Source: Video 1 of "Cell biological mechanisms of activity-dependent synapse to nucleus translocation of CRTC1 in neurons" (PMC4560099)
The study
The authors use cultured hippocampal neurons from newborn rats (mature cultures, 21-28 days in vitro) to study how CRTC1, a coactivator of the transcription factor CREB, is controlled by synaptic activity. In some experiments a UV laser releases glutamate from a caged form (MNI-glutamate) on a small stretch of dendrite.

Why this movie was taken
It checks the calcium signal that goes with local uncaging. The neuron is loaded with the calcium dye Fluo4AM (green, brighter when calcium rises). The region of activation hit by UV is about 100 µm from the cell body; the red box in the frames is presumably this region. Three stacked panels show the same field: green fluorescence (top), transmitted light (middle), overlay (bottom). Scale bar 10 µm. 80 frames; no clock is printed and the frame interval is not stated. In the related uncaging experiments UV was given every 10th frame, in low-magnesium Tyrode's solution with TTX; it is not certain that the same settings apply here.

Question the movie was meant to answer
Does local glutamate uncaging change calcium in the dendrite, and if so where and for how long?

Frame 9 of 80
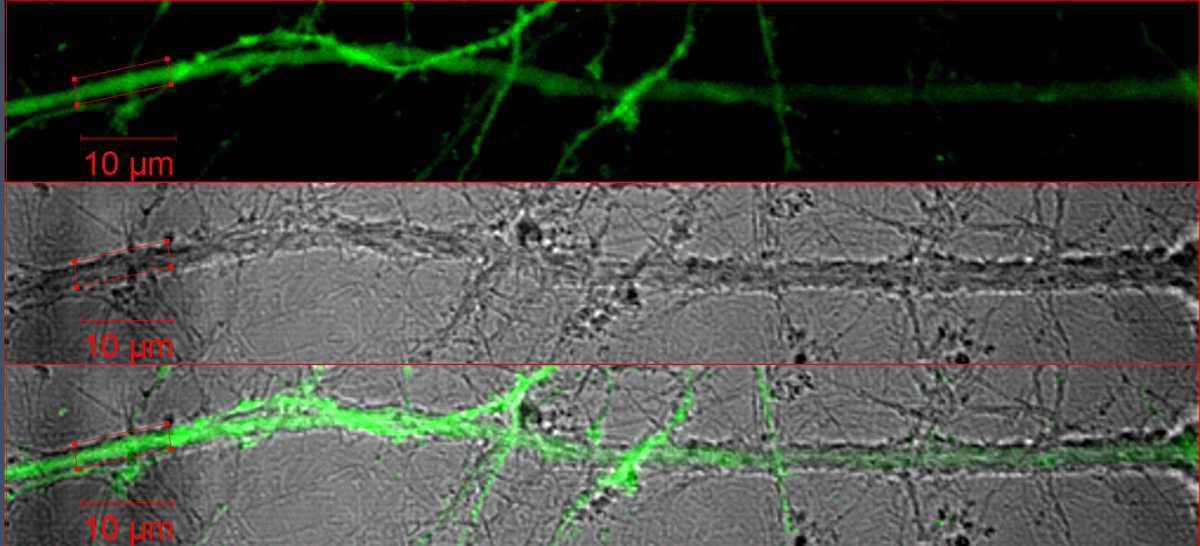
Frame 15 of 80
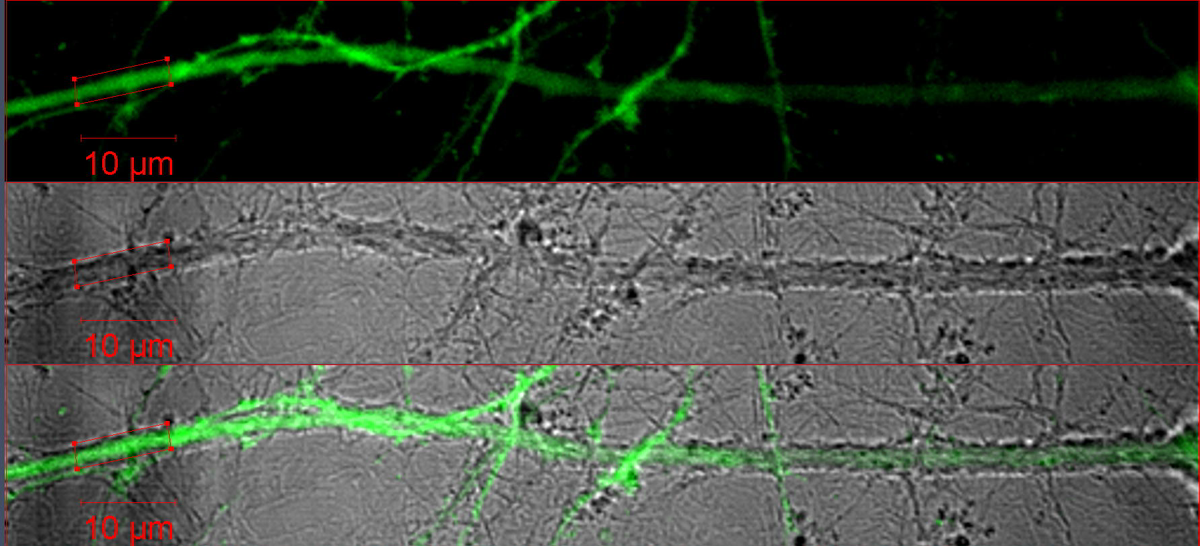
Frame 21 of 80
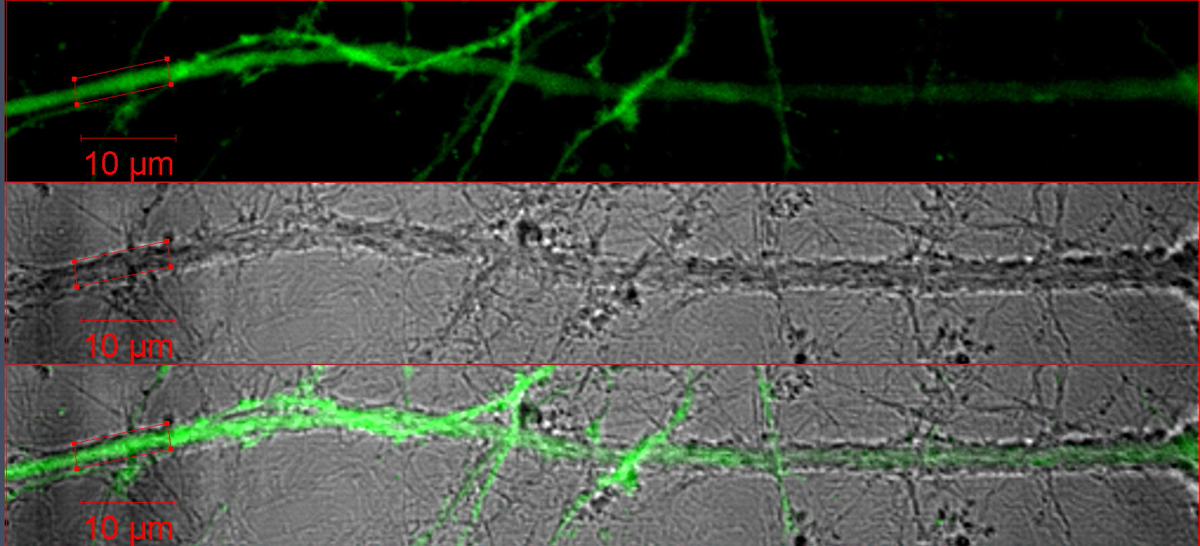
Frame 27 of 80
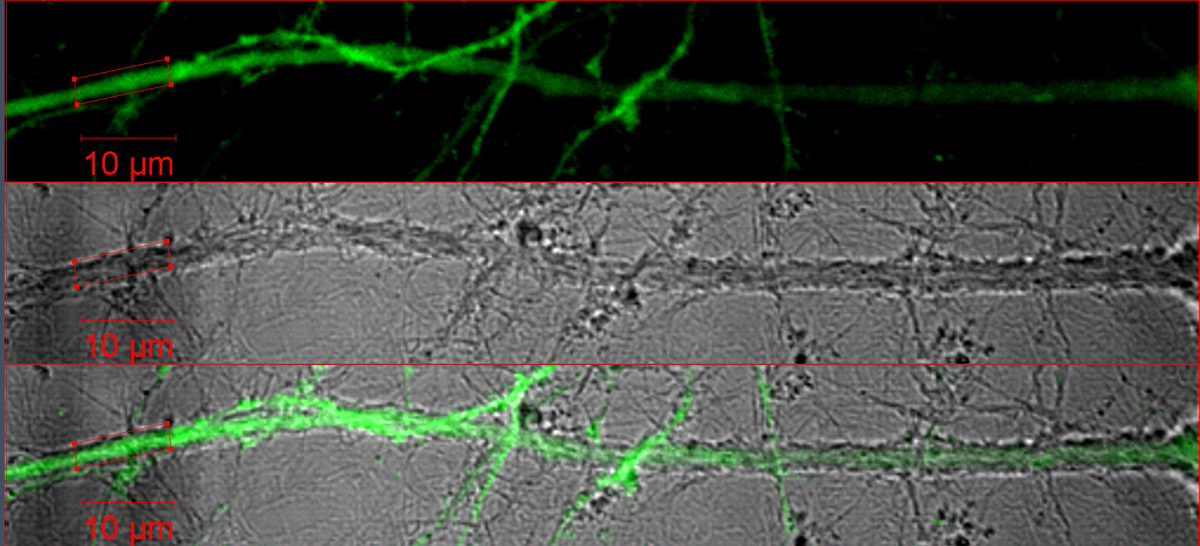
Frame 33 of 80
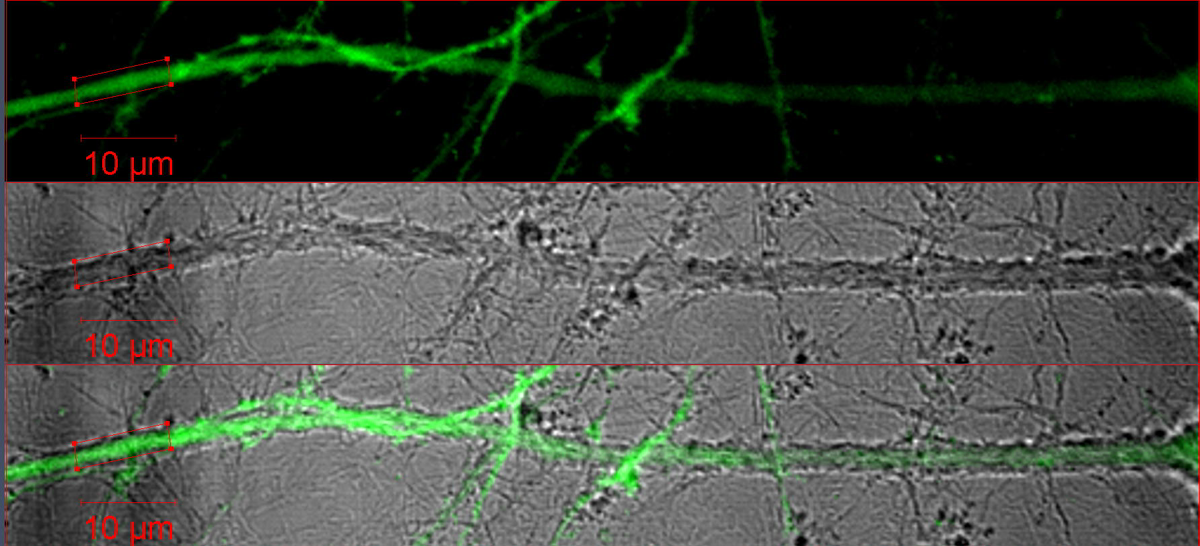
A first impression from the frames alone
Calcium cycling degrades only near the uncaging site. Seen: in the box, the fraction cleared between pulses falls from about half in early cycles to about a quarter in late ones, low points rise, peaks fall modestly, and the step shrinks to about 40% of that at frame 15. The shaft some 40 µm away keeps its step and clearance. The dendrite therefore carries a spatial memory of repetition. Inference: local overload of extrusion or mitochondria, lingering glutamate, receptor desensitization, UV damage to membrane, or altered dye. Uniform bleaching or whole-cell rundown would not leave the 40 µm site intact.

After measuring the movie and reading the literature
Repeated glutamate pulses slow calcium recovery, not only locally
In the single neuron filmed, calcium falls more slowly after each repeated glutamate pulse at the stimulated stretch and not farther along the same thick dendrite, but all six measured spots on thin processes 40-69 µm away slow too, so the change is not confined to the uncaging site.

What cannot be tested comes first: this is one movie of one neuron, with no UV-only control and a non-ratiometric dye, so the cause is open. The published mean of seven shows no progressive slowing.

Each pulse, every six frames, brightens the dendrite at once; it then dims until the next. The first reader said this cycle degrades only near the uncaging box.

The box part is right. Between pulses the box loses about half its displayed brightness early and a quarter late; low points climb from 61 to about 80, peaks fall from 122 to 107, and the step at frame 75 is 43% of that at frame 15, 41% after drift correction. The same brightness band takes about twice as many frames to cross late as early, which display scaling cannot fake. Along the same shaft the effect is local: 3 of 3 windows within 10 µm lose clearance and 0 of 3 at 40-58 µm do.

'Only' is wrong for the field. Six of six spots on thin processes 40-69 µm away lose clearance, and an amplitude-free measure of the fall slows in all six. The matched-brightness test could be run in three and agrees in three. These spots are fewer than six processes: two share a neurite, and the 43 µm branch runs back almost to the box. Two crossing neurites are the cleanest remote cases. Whose they are, and how glutamate reaches them, is unknown.

What decides which process slows is not shown. Distance works within the shaft but not across all 13 sites; early step size fails too. The shaft at 19 µm steps almost as strongly as the box, yet keeps its step. The 58 and 69 µm spots lose mostly peak, with little rise in low points.

The likeliest account, about even odds, is residual glutamate and calcium building up because pulses outpace removal, read through a compressive dye. Progressive lengthening of dendritic plateaus over a glutamate train is published and attributed to residual glutamate (PMC3429100), by voltage in slice. UV bleaching probably adds to the lost step: late peaks dip in a notch about matching the box. It would not raise low points or slow distant neurites. A site-specific failure of pumps or mitochondria is unsupported.

The paper says calcium dissipated rapidly and did not reach the soma; Fig. S4E averages only the flanks, and those flanks do slow in this movie. Figures 1, 5 and 6 plot no calcium. This is a modest new case of a known effect.

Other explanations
1) UV bleaching or damage in the box. For: late/early peak ratio dips to 0.81-0.91 from -5 to +8 µm but is 0.94-1.04 outside it, a notch about matching the box; box/flank ratio at the pulse frame falls from 1.10 to 0.97 and refills within late cycles. Against as sole cause: it does not raise troughs (up in box and flanks) nor slow neurites 53-69 µm away. Damage-driven slowing of the box itself, with a different cause remotely, is not excluded. Probably a contributor to step loss; about 20% as main cause in the box.
2) Dye saturation alone. For: flat shoulder after late peaks (first-frame drop 14 to 2.6). Against: peaks do not climb to a ceiling; calcium must still rise to move up the curve. About 10%.
3) Specific failure of calcium extrusion or mitochondria at the site. Fits slower fall; no pump or mitochondrial data; not unique to the site. About 10%.
4) Desensitisation: explains smaller steps (and the 58-69 µm peak loss), not rising troughs. About 5% as main cause.
5) Drift, focus, uniform bleaching: do not account for the box. Remainder: unlisted causes.

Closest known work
PMC3429100 (opened): glutamate pulses on basal dendrites give plateau potentials that lengthen progressively (eighth about 130% of first, n=14 distal sites), attributed to residual glutamate, more so with larger doses and shorter intervals. Same: repeated focal glutamate on one dendrite, recovery lengthens. Differs: slice, somatic voltage not calcium in that test. Left as new: only the spatial pattern across pulses, in one cell.
PMC2034355 (opened in part): dye saturation and extrusion shape dendritic calcium decay; background, not repeated glutamate.
PMC6592955 (not opened; abstract): repetitive uncaging in spines, CaMKII readout.
PMC9313431 (not opened; abstract): delayed calcium deregulation under sustained glutamate.
From memory, untested: activity-dependent depression of dendritic calcium extrusion; sustained dendritic calcium gradients after repeated glutamate. Searches 20 and 21 did not find them; one guessed id was not in the collection.

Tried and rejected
My first wording, that strength of drive sets the slowing, is withdrawn: no significant correlation across 13 sites. Distance alone also fails across all 13 (rho -0.05 step, -0.04 clearance) though it holds within the shaft. Drift, defocus and box saturation measured and small. Exponential time constants not fitted and dF/F not computed: decays are nearly linear on the display scale and black is clipped. Shaft windows at 24 and 54 µm set aside because other processes overlap them. Far-shaft clearance at 58 µm is confounded by slow recovery from the first pulse. Thin processes beside the box hold high and nearly flat, without steps, and were not used as controls.

